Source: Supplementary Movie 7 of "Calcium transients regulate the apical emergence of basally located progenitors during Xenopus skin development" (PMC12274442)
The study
The authors film and perturb the developing mucociliary skin of Xenopus embryos. Progenitors of multiciliated cells (MCCs) start below the surface layer and join it, a process called apical emergence. The study asks what intracellular calcium signalling does in this process.

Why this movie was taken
Phospholipase C (PLC) splits the membrane lipid PIP2 into IP3, which can release stored calcium, and diacylglycerol (DAG). To follow PLC activity, the authors expressed GFP-PKCgamma-C1a, a DAG-binding sensor, from injected DNA. A live stage 19 embryo with no inhibitor treatment mentioned is imaged by confocal microscopy during MCC apical emergence. There is one panel, in greyscale that appears inverted, so darker should mean more sensor signal. The printed clock runs from 0 to 4410 s over 148 frames, about 30 s apart. No scale bar is seen in the frames checked. The paper identifies the sensor-expressing cell it analyses as an MCC; the frames do not label individual cells.

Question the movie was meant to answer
What does the DAG sensor signal do over time in an MCC during apical emergence?

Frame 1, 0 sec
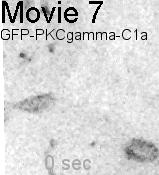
The embryonic frog epidermis has two layers: a surface sheet made mostly of mucus-secreting goblet cells, and a deeper layer where MCC progenitors are born. From work in this tissue, these progenitors move up between the goblet cells, wedge into junctions where several of them meet, and then open an apical surface by remodelling actin. PLC could feed this process by cleaving PIP2 into IP3, which can release stored calcium, and DAG, which stays in the membrane. The C1a domain binds DAG, so the GFP sensor should shift from cytoplasm to whichever membrane is producing it. Sensor level alone also depends on expression and on how much of the cell lies in the focal plane.

Injected DNA is inherited mosaically, so only scattered cells report while their neighbours stay near background. One is a tapered, spindle-like cell with weak, mottled sensor and a slightly stronger patch on one margin; a smooth oval within it may be the nucleus or a large yolk platelet. A rounder cell carries more sensor in a granular rim around a paler centre, perhaps membrane or peripheral cytoplasm. Neither shows a strong, focused DAG pool, so this looks like a low starting state. Which cell is the analysed MCC, and how far it has emerged, cannot yet be told.

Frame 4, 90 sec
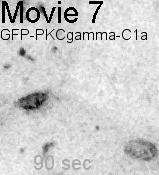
The spindle-like cell gathers sensor within about a minute, consistent with a pulse of PLC activity making DAG in its membranes. Its signal stays weak for the first 30 s, then climbs at 60 s and again at 90 s. The strongest patches lie along one end of the margin at first, then along the opposite margin and across the cell, so no single fixed site dominates. New GFP synthesis and maturation would be too slow for this; existing sensor being recruited to membrane is a better fit.

The rounder cell loses some of its granular rim over the same interval, which argues against a field-wide change in brightness and suggests that each cell is regulated separately. The spindle cell also becomes shorter and blunter, so contraction, or its movement through the focal plane, could concentrate the signal without any new DAG. A fall back toward baseline in a similar profile would favour a true pulse. Its smooth oval can no longer be followed, so that identity stays open.

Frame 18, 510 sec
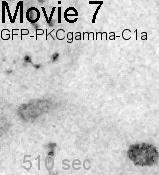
The spindle-like cell appears to make DAG in repeated pulses. Its first rise has faded by 150-180 s while its profile stays similar, the fall that favours a true pulse over contraction alone. Sensor builds again from 210-240 s, is far stronger by 270-300 s, when the densest patches reach the limit of the display, and keeps a dense core until about 420 s before dropping to a pale, mottled level by 510 s. At its peak the sensor gathers mainly in one half of the cell, with a smaller patch toward the opposite tip, so production or recruitment is now uneven; a single plane cannot separate surface from internal membrane. The fall probably reflects DAG kinases or lipases outpacing PLC, releasing the sensor.

The rounder cell is palest near 240 s, starts to gain sensor at 270 s while the spindle cell is still rising, and goes on gaining until granules fill its once-pale centre at 510 s. The two cells therefore begin together but peak about four minutes apart. The different time courses argue against a field-wide imaging change and show separate control of DAG level, although a shared trigger for the onset is possible. Neither cell visibly expands an apical surface.

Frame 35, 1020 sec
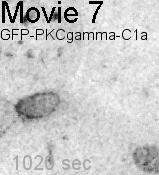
The spindle-like cell fires another brief DAG pulse that crosses the cell, then keeps the sensor mainly at its periphery. At 600 s the sensor lines one long margin and the adjoining tip. At 810 s it concentrates at the other end, 30 s later it is densest at that first tip and mottles the rest of the cell, and by 930 s it has faded to a pale interior with a faint rim. PLC was therefore probably activated at one end and then the other, either as a travelling signal or as two sites firing in quick succession. The outline shrinks by roughly a tenth between 780 and 840 s and then widens again, while mean sensor rises by about a third, so compaction could explain only part of this rise; PLC activity soon offset by DAG removal fits better.

By 1020 s a nearly continuous rim has strengthened, heaviest at the same tip as at 840 s. This suggests DAG at the plasma membrane, perhaps with locally higher PLC activity, though obliquely cut membrane could exaggerate the tip. The cell's profile has also broadened into a full ellipse. That could be early apical expansion, or a wider part of the cell rising into focus.

The rounder cell loses sensor gradually until about 930 s, with a small recovery near 960-1020 s, so its dynamics remain separate and slower.

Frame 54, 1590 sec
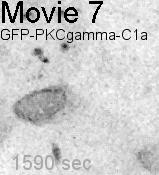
The elliptical cell widens its profile while its DAG signal subsides, then fires twice in quick succession. The tip-heavy rim is still strong at 1080 s and fades by 1110-1200 s, when the outline has grown only modestly, so dilution over a larger membrane cannot fully explain that loss; DAG removal overtaking PLC fits better. Most of the widening comes between 1200 and 1410 s, when the sensor is palest. Sensor then rises across the cell at 1440 s and peaks at 1470 s, about as strong on average as the 840 s pulse. It dips at 1500 s and at 1530 s is concentrated on the margin at the tip favoured at 1020 s. By 1560-1590 s only a weak rim remains, along one long margin and at the opposite end. One cell-wide pulse and one confined to a recurrent tip, a minute apart, suggest that PLC can be activated on different spatial scales.

The outline narrows by several per cent during the broad 1440-1470 s pulse and is wider again by 1500 s, perhaps a brief contraction. The sustained growth makes apical expansion more plausible, but a wider level of a rising cell would look similar, and faint signal beyond one end may be its out-of-focus body. The rounder cell fades with small fluctuations, then shows only a pale remnant, perhaps leaving the focal plane.

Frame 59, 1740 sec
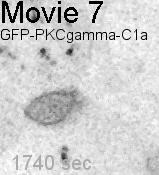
The elliptical cell fires a stronger DAG pulse from a quiet state at 1590 s. At 1620 s sensor gathers sharply at the tip favoured around 840-1020 s and at 1530 s. By 1650 s, its peak, it also forms patches along the far margins and mottles the interior. It spreads more evenly by 1680 s and falls to a thin, pale rim by 1740 s. This tip is a recurring hotspot, perhaps where PLC or its activating receptors concentrate, and the signal seems to spread from it through the rest of the cell.

The outline shrinks by roughly 15% between 1590 and 1680 s and is widening again by 1740 s, whereas mean sensor rises by nearly half, so compaction adds to the rise but cannot be its main cause. Dip and recovery together look more like a reversible contraction than a pause in expansion. DAG's sister product IP3 could drive it by releasing calcium: in Xenopus MCCs, optogenetically induced calcium entry shrinks the apical surface, which then re-expands [PMC11942550]. Calcium is not imaged here, and tilt or focus could also narrow the profile, especially as the opposite end blurs. The pale remnant of the rounder cell is drifting out of the field with the tissue.

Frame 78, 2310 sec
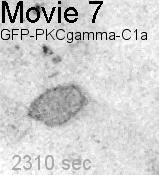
The elliptical cell makes three more DAG pulses of different form while its profile widens. At 1830 s sensor concentrates strongly at the end that was blurred at 1740 s, opposite the recurring hotspot, and outlines a curved structure just inside it, perhaps a membrane fold or an internal compartment. That pulse is gone by 1920 s. The second starts at the same end at 1980 s, fills the cell with patches along the margin by 2010-2040 s, and has faded by 2130 s. The third gathers at the original hotspot tip at 2250 s, is dense there at 2280 s with little change elsewhere, and has mostly cleared at 2310 s. PLC can therefore probably be activated at either end or cell-wide, and the hotspot tip is a preferred site rather than the only one.

The profile broadens by roughly a fifth from 1740 to 2310 s, including the pale phases, so expansion continues. It narrows modestly during the cell-wide pulse but not clearly during the two end-confined ones, which would fit contraction only when PLC signalling is widespread. By 2310 s the blurred end has become a defined margin and the outline is more angular, as expected if an apical surface is being shaped by neighbouring junctions. Those neighbours are unlabelled, and a flatter tilt or rise into focus could contribute. The weak rim at 2310 s, strongest near the tip that just fired, is probably the tail of the third pulse.

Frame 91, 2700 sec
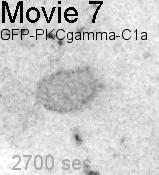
The elliptical cell stays in a low-DAG state while its profile rounds out and grows. Sensor remains pale and granular inside a thin rim, with only a slight strengthening along the margins around 2520 s that is gone by 2550-2580 s and too small to count as a pulse like those before. PLC output therefore probably sits near balance with DAG removal. From 2340 s no 30 s step shows a pulse, so this is the longest quiet period so far.

The pointed end present at 2310 s becomes blunt, mostly by 2640 s, and the outline area rises by about a fifth by 2670 s, at least as fast as it grew while the cell was pulsing. Continued expansion at low DAG suggests that broadening does not need a simultaneous pulse, though earlier pulses could have prepared the actin cortex, and a different focal level could also enlarge and round the outline.

The rim is most broken at 2700 s, just after the cell and nearby specks shift together and the haze over the whole field rises. Tissue movement or a change in focal level may blur it, so that weakening need not mean membrane DAG was lost.

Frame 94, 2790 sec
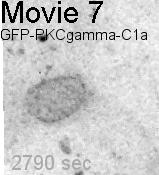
The elliptical cell stays in its low-DAG state, with modest sensor still held at the plasma membrane. The rim broken at 2700 s is sharper along much of the margin by 2760 s and still visible at 2790 s. This supports the earlier reading that tissue movement had blurred it, rather than DAG having been lost. The interior changes too little to separate from frame-to-frame flicker and no end of the cell dominates, so PLC output and DAG removal probably remain near balance.

The outline widens slightly, perhaps by 5-10%, but close to the scatter between frames. It turns briefly more angular at 2730-2760 s, then rounds again while the cell and nearby specks drift together. Tissue shear or a changed focal level explains this better than active remodelling, so these 90 s add no clear evidence of further apical expansion.

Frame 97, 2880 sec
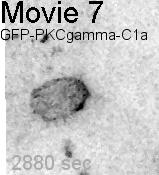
The elliptical cell breaks its long low-DAG state with a new, strongly polarised pulse. Sensor changes little by 2820 s, then sharpens into a nearly complete rim by 2850 s over a still-pale interior, so recruitment seems to begin around the plasma membrane. By 2880 s, one 30 s step later, it accumulates intensely along one end, with mottled signal just inside, while the opposite end rises much less. PLC has probably been activated locally there, faster than DAG can diffuse away or be consumed. A membrane fold could add to the densest patch, but better focus alone would not favour one end so strongly.

The active end also becomes more angular and the profile narrows slightly, perhaps through local actomyosin contraction, though tissue drift could do this too. A smooth, sensor-poor oval reappears near the quieter end, possibly a yolk platelet or vesicle. Fine spikes along one long margin may be protrusions, but one frame cannot establish that.

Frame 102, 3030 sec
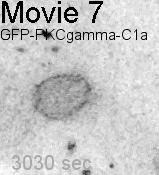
The elliptical cell carries its polarised DAG pulse to a peak and clears it within about a minute. At 2910 s sensor forms dense patches just inside the active end and strengthens along one long margin, so PLC activity, or the DAG it makes, has spread beyond the first site. By 2940 s the signal is falling and more even, with a broken arc inside that end that may be a membrane fold or internal membrane. Only a small marginal patch near the active end persists at 2970 and 3000 s, and by 3030 s it has merged into a thin, fairly even rim. DAG removal probably overtakes PLC almost everywhere, and last where DAG was densest.

The profile is most compact and angular near the peak, then rounds and widens as sensor falls. That fits a brief calcium-driven contraction followed by relaxation, though calcium is not imaged here and tilt or focus could contribute. The fine spikes at 2880 s do not persist, so they are poor evidence for protrusions.

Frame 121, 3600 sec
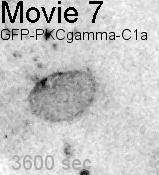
The elliptical cell now makes DAG in small, short-lived membrane domains rather than the cell-wide pulses seen earlier. Sensor is pale at 3120 s, concentrates in a clumpy patch on one long margin at 3210 s, and has largely left that patch 30 s later; a weak patch at one end at 3270-3300 s also fades. After a quiet state to 3420 s, a dense stretch appears on one margin at 3480 s. At 3510 s, while that stretch breaks into patches, a ring with a pale centre stands out just inside the diagonally opposite end. By 3540 s the ring is replaced by a compact patch, and by 3600 s a dense patch sits on the margin near where it had been. PLC is probably activated at changing sites, with rapid DAG removal confining each one.

The ring is clear in only one frame, with a faint precursor 30 s earlier, so a stable compartment is unlikely. A brief membrane invagination or a patch of cortical membrane seen face-on fits better, and a short-lived large vesicle remains possible.

The profile is clearly larger than at 3030 s, including during the pale phase. This fits continued apical expansion between local bursts, although a changed focal level could contribute.

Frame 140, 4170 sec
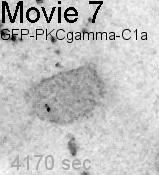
The elliptical cell keeps firing DAG from one preferred site near its end, then falls quiet. The marginal patch seen at 3600 s is strong at 3630-3690 s, while the opposite margin also strengthens briefly at 3630 s. It contracts to a round spot at 3720 s, almost fades at 3750 s, is a dense clump again at 3780 s and shrinks at 3810 s. At 3840-3870 s it gives its strongest burst, with intense foci and mottled sensor filling that end of the cell, and by 3900 s only a small internal body is left, lost by 3930 s. The site therefore reignites several times over five minutes, with rapid loss between bursts, which fits repeated local PLC activation better than one sustained pool. DAG-rich membrane might be internalised as the last burst ends, though ruffled membrane crossing the focal plane could look similar.

A different compact spot appears at another margin by 3930-3960 s. It lies outside the outline, clear of the cell at 4020 s, returns to the margin by 4080-4140 s, and overlaps the cell at 4170 s. That path makes a mobile particle on the embryo surface, or a motile protrusion, more likely than an internalised DAG domain.

The profile widens by roughly a tenth, mostly after the last burst, and gains a sharp corner as its rim weakens. This fits apical shaping at neighbouring junctions under low DAG, although the blurred edge suggests that focus has also changed.

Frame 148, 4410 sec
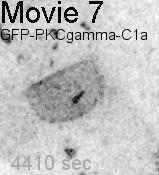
The elliptical cell stays mostly low in DAG while compact, changing bodies cross it, and perhaps starts a new broad rise in the last frame. The mobile spot that overlapped the cell at 4170 s lies on the margin at 4200 s, is smaller at 4230 s and is lost by 4260 s. Two bodies are present at 4290 s, a clump sits on the lower margin at 4320 s and only a faint internal spot remains by 4380 s. Because the earlier spot passed outside the outline, some of these may be moving particles on the embryo surface; mobile vesicles, apical membrane folds or local PLC bursts could also produce them. At 4410 s a dense, elongated body lies well inside the profile, while sensor strengthens across the cell and at one corner. The cell-wide part is less easily explained by debris and may be a new pulse, but one frame cannot show whether it would have risen further or cleared.

The profile changes little in size but keeps one straight side and sharp corners, consistent with shaping by neighbouring junctions. Over the whole movie, DAG pulses recur as the profile grows, but broadening also continues between them, so the movie shows association rather than cause.

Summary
PLC cleaves PIP2 in the membrane, leaving DAG there to recruit the C1a sensor, while DAG kinases and lipases probably remove it. The analysed cell, presumably the MCC, starts at 0 s as a narrow spindle with weak sensor. It then produces repeated DAG pulses, peaking near 90, 270-300, 810-840, 1020-1080, 1470, 1530, 1650, 1830, 2010-2040 and 2280 s, most clearing within one to three minutes. A rim at 1020 s places much of the sensor near the plasma membrane. The cell is then quiet from about 2340 to 2820 s, and a polarised pulse peaks at 2910 s, clearing by 3030 s. Later signal is mostly local: brief patches at 3210 and 3480-3540 s, then one site that reignites from 3600 to 3870 s. Low DAG follows until a possible broad rise at 4410 s.

Meanwhile the profile grows about six- to sevenfold in area, from spindle to ellipse to an angular outline. This fits apical expansion under constraint from neighbouring junctions, although a wider level of a rising cell entering focus could add to it. The outline grows at least as fast in the quiet period as during the pulses before it, so pulses and growth are associated but neither is shown to cause the other.

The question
The DAG sensor signal rises and falls repeatedly in the emerging cell, rather than switching on once or climbing steadily. The movie answers this clearly for the presence of transients: 60-150, 210-510, 1590-1740, 2220-2340 and 2820-3030 s show rises and falls too fast for new GFP synthesis and larger than any accompanying size change. Background and nearby specks do not follow them. Peak heights are minimum values where the display saturates, as at 270-420 s. It answers only partly for what the pulses mean. There is one followed cell, one view without depth, no membrane reference and no calcium reporter or inhibitor. Emergence is inferred from the growing profile (0, 1020, 2700, 4410 s). PLC activity is the likely source, but DAG can also come from other pathways, and events shorter than the 30 s interval would be missed.

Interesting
1. PLC output changes site and scale. Pulses cross from one end to the other (810-840 s), favour one tip (1530, 1620, 2280 s) or the opposite end (1830, 2910 s), or fill the cell (1470, 2010-2040 s); after 3120 s smaller domains dominate. Activating cues may move, or signalling may become more local as the surface grows. Confidence is moderate. Imaging z-stacks with a membrane marker and a PIP2 sensor in many MCCs would test this.

2. The outline shrinks by roughly 7-18% and re-expands around the broad pulses (840, 1470, 1650, 2010-2040 and 2910 s), but not clearly around the end-confined ones (1830, 2280 s). Pulses may trigger brief actomyosin contraction within net expansion. In Xenopus MCCs, induced calcium entry makes the apical surface contract and then re-expand, and this needs myosin [PMC11942550]. Confidence is low to moderate, because the size of the dip depends on how the edge is drawn, and tilt and focus remain possible. Co-imaging DAG, calcium and F-actin, with acute PLC or myosin inhibition, would test it.

3. Late in the movie one margin site reignites repeatedly (3600-3690, 3780 and 3840-3870 s), as if PLC activators were held there. It is distinct from the compact spot at 3930-4230 s, which passes outside the cell at 4020 s and is probably a surface particle or protrusion. The elongated body at 4410 s could be either. Confidence is moderate for the reignition and low for its cause. A DAG-binding-dead C1a control, a membrane marker and optical sectioning would separate these.

